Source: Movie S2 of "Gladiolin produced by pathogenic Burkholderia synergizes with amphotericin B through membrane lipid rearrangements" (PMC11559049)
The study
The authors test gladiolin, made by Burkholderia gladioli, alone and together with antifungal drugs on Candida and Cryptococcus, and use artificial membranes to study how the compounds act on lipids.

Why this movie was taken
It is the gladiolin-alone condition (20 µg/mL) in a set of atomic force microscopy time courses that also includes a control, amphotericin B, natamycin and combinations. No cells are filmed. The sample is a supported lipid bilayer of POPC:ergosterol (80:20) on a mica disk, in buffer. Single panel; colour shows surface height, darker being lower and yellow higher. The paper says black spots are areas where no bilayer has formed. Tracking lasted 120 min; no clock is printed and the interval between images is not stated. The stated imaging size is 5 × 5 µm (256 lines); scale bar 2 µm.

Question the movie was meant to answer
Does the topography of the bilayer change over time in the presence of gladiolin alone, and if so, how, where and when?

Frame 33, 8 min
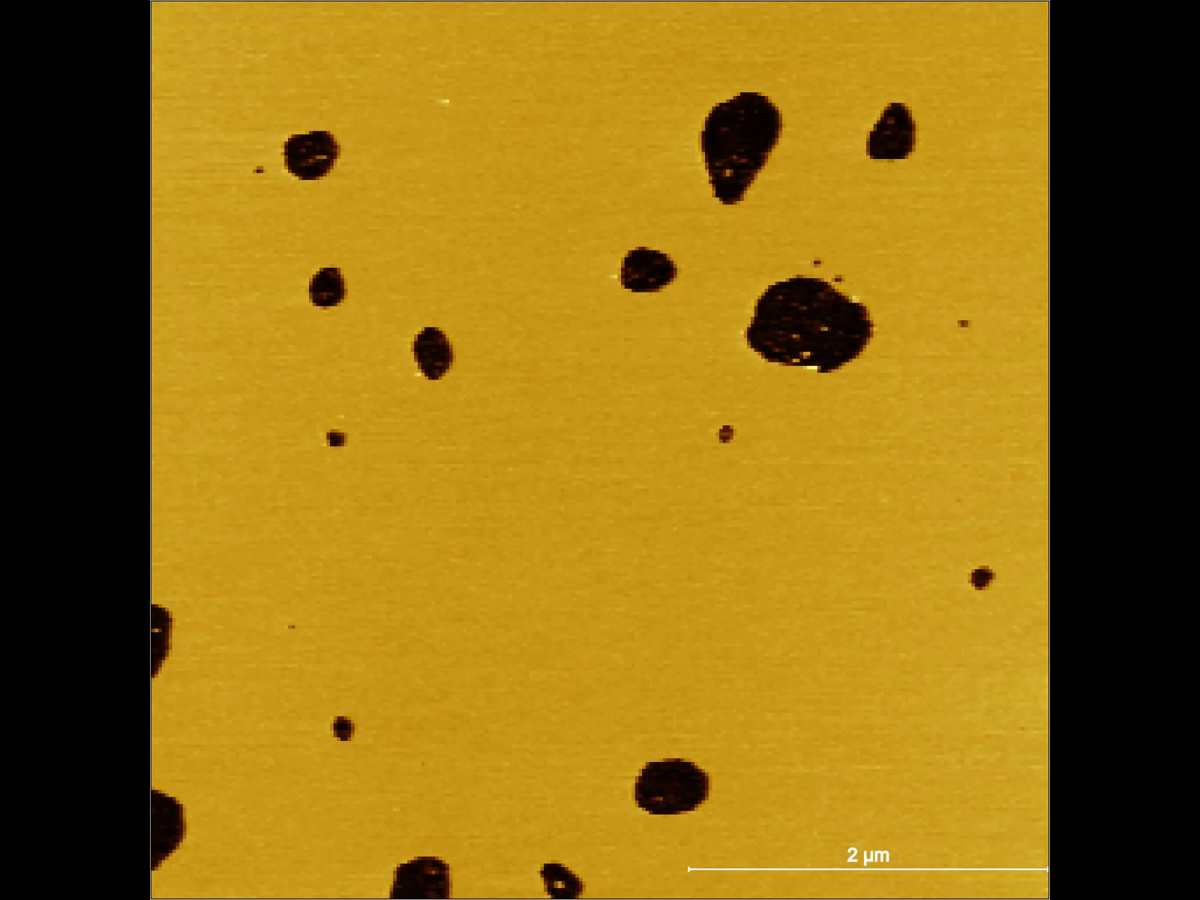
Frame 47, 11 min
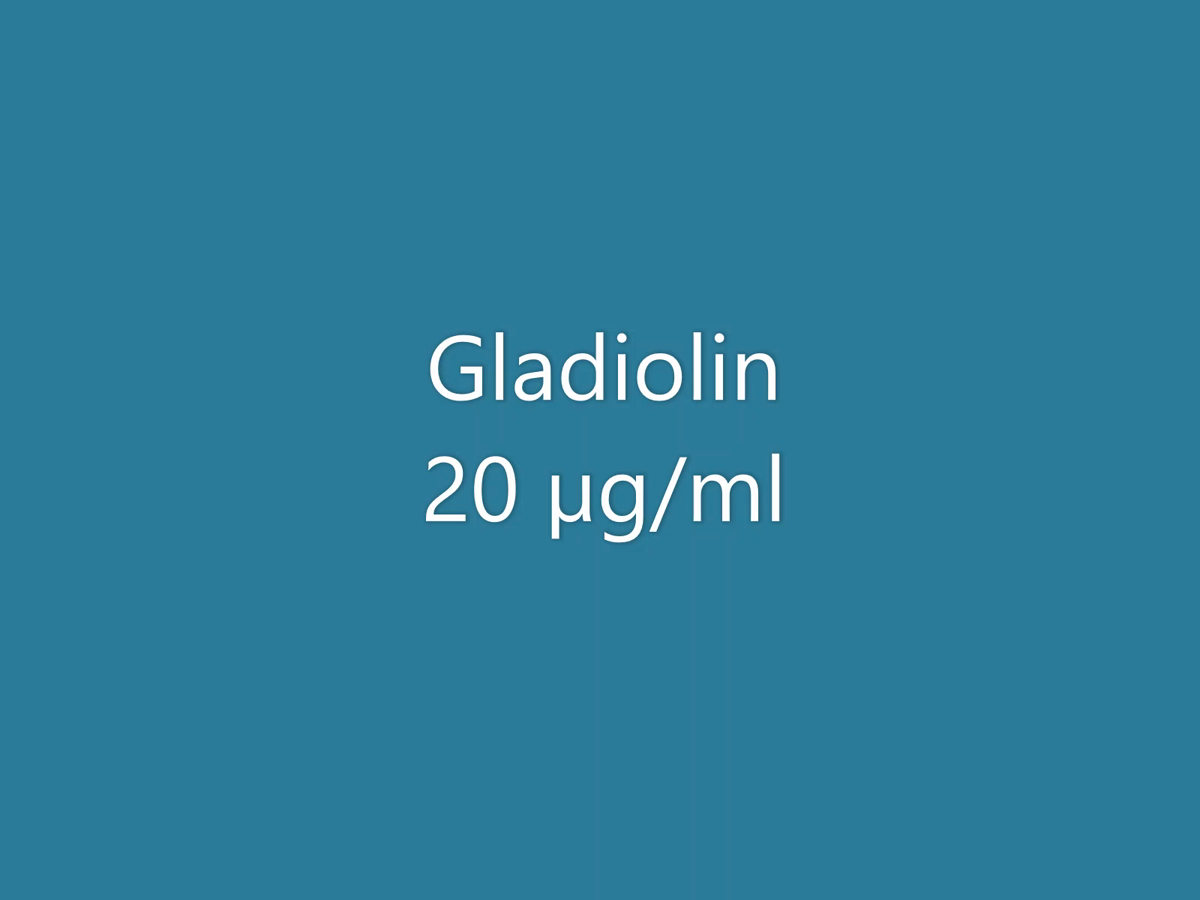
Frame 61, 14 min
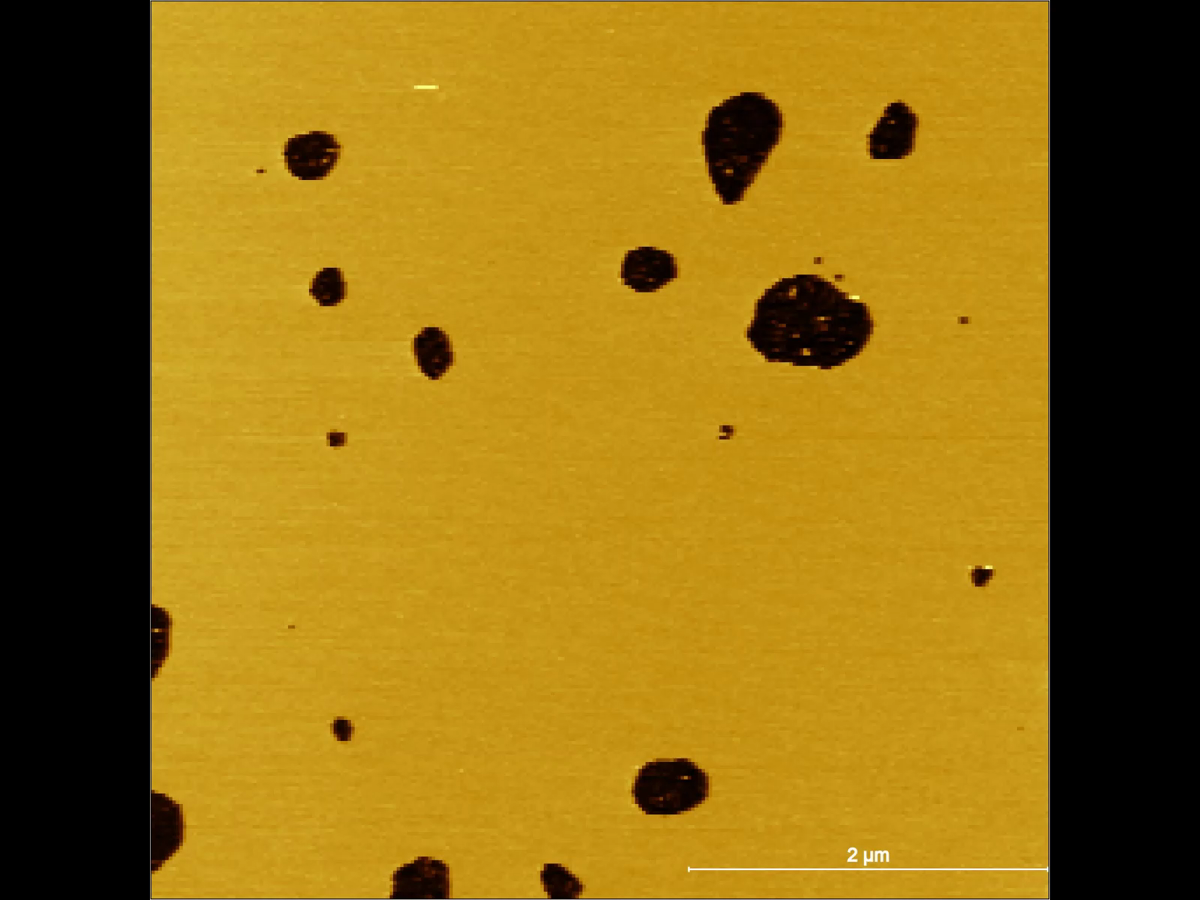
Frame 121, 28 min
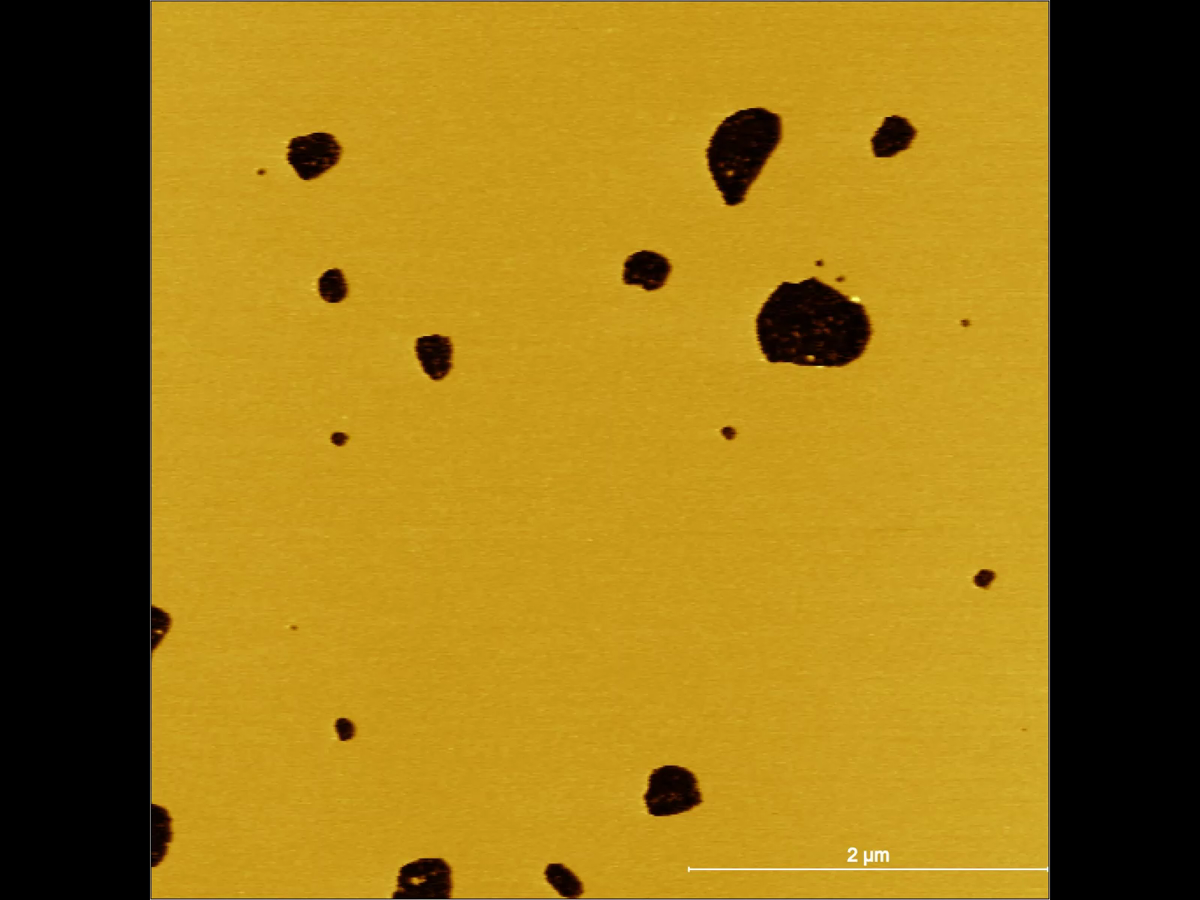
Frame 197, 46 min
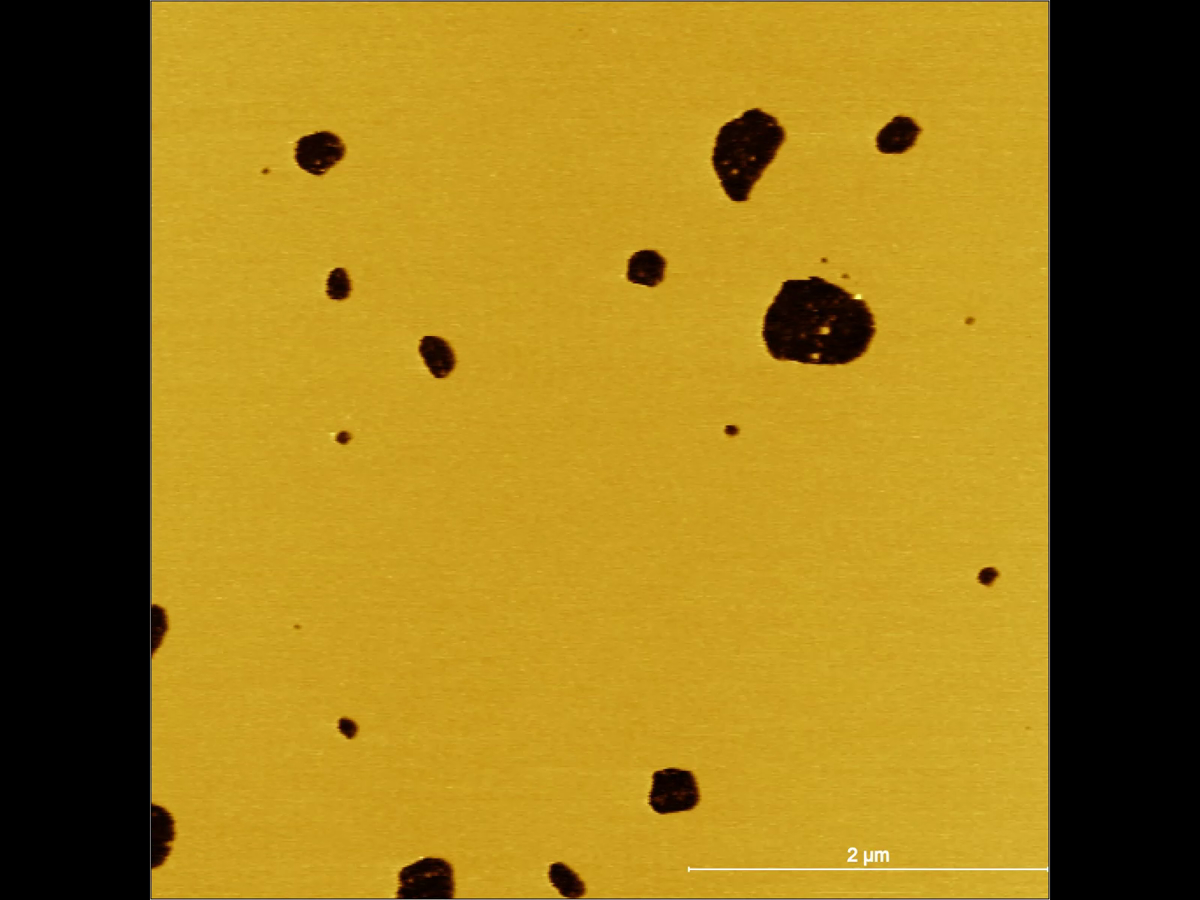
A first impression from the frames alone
Gap rims slip together at onset, then move out of step. Rims hold through the 14, 17 and 20 min scans. Between 24 and 28 min the pear-shaped, largest, upper-right and low-field gaps all lose area within about two scans. Later releases are staggered: the low-field corner by about 51 min, the largest gap's right corner near 62 min, the pear's side corner near 68 min and the waisted gap's tip near 75 min. A simultaneous first release followed by isolated ones would fit a sheet-wide rise in lateral pressure crossing a depinning threshold, with strongly pinned sites left to fail one by one. Slow gladiolin uptake could supply that pressure, but so could solvent exchange or lipid arriving from outside. The pressure and its source are inference.

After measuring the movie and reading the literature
Membrane gaps shrink together, cause unproven
In one movie, all ten measured holes in an artificial membrane shrank over two consecutive images a few scans after gladiolin was added and kept closing later, although the paper says nothing changed; coordinated apparent shrinkage also followed an addition without gladiolin, so the cause is unproven.

First, what is missing. The claim that gladiolin caused the burst needs repeat solvent-only additions and several doses; neither exists here. The shuffle test on the DMSO control and a correction for a uniform tip effect were not run within the call limit. And one result goes against a gladiolin-specific cause: natamycin without gladiolin also shows a shared early shrinkage, in 8 of 8 tracked gaps, although it largely reverses and debris blurs those outlines.

What is seen: a supported bilayer that leaves mica uncovered has free edges, and in this movie they advance. Using one image per scan, total gap area fell 3% over the first five scans, to 0.97, then dropped to 0.89 and 0.79 in two scans, and ended at 0.41. Ten of ten gaps shrank across those two scans. Mean rim motion was 6.9 and 10.4 nm, against 0.5 nm before and about 1.4 nm after; thirteen local patches vanished, none in the four scan pairs before. Shuffling the gaps' steps never reproduced that mean. But only 4 of 8 gaps made slips above 8 nm, and clustering of such large slips is not significant (p=0.06). The smaller moves, 3-7 nm, are of a size that shared measurement shifts also produce in other scans.

The later half of the first reading is not confirmed. Some slips are isolated, yet several gaps move together at frame 226, and steps after the burst are still shared (p=0.0008), weakening after that scan. The minutes are frame counts; matched by eye to the paper's stills, the burst lies at about 7-10 min.

The burst sits among microscope changes: stripes just before, and a jump from 256 to 384 pixels at its second step. The first step precedes that jump, outlines change shape and the loss persists, so most of it is probably real edge motion. The DMSO gaps also shrink, by 7% before addition and about 12% after, then level off near 0.81 without an equal burst. Gladiolin plus amphotericin shows prompt loss in 8 of 12 gaps; amphotericin alone does not until late.

I favour disturbance on addition (0.40) over gladiolin uptake (0.30); pressure and depinning are untested. The paper reports no change, yet its Fig 5A and S4B stills show smaller gaps. The nearest paper opened, PMC10672887, shows resealing of peptide-made voids. What remains is an unreported, real but confounded closure in one movie.

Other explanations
1) Gladiolin enters the bilayer and enlarges it (0.30). For: delay after addition, persistence, prompt loss in S4, and the paper's SPR reading of slow irreversible insertion. Against: one movie, one dose, no matched solvent burst test; S5 shows early shared shrinkage without gladiolin; S4 also lays raised material over gaps, so it is not a clean repeat. 2) Ordinary closure of an incompletely formed bilayer or lipid arriving from outside (0.15). For: DMSO gaps shrink. Against: total area fell only 3% in the five scans before the burst. 3) Measurement artefact as the main cause, tip, threshold or sampling (0.10). For: similar 5-7 nm moves on several rims at 106, small holes shrinking too, reversible shared dips in S5/S6. Against: up to 21 nm local losses, reshaped pear, 8% loss before the sampling change, no reversal. Remainder unknown (0.05). 4) The first reader's picture, synchronous first release then isolated pin failures: first half fits the mean steps, not the count of large slips (p=0.06); second half is contradicted by shared later steps (p=0.0008).

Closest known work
Nearest paper opened: PMC10672887 (passages), AFM of supported bilayers with peptide CM15, where small peptide-made voids partly reseal with time and an unexposed, long-scanned control does not change. Same: defect closure followed by time-lapse AFM. Differs: peptide, E. coli lipids, voids made by the agent. Left as new: measured shrinkage of pre-existing gaps with gladiolin alone, mostly shared early steps, in one movie, cause unproven. PMC12735085 (opened, passages): Pep-1 erodes POPC patch edges and widens holes, the opposite direction. PMC11559049 (source, opened): same stills, text says no change. PMC7762259 and PMC9097520: openings only in search results, not opened. Seven searches found no report of gladiolin closing gaps or of synchronised rim slips.

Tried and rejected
Sampling change as full cause: rejected (8% loss one scan earlier; downsampling). Repeated frames as data: each scan counted once. Nominal minutes as a clock: rejected. Strictly staggered late slips: not supported. Control frames 211-241 as a burst: rejected, stripes visible and losses accompanied by large gains. Not run, call limit reached: the same shuffle test on the DMSO control, a rim-by-rim correction for a uniform tip inset, and a computed match of Fig 5A to scans. Cannot be run here: solvent repeats, dose series, unscanned areas.

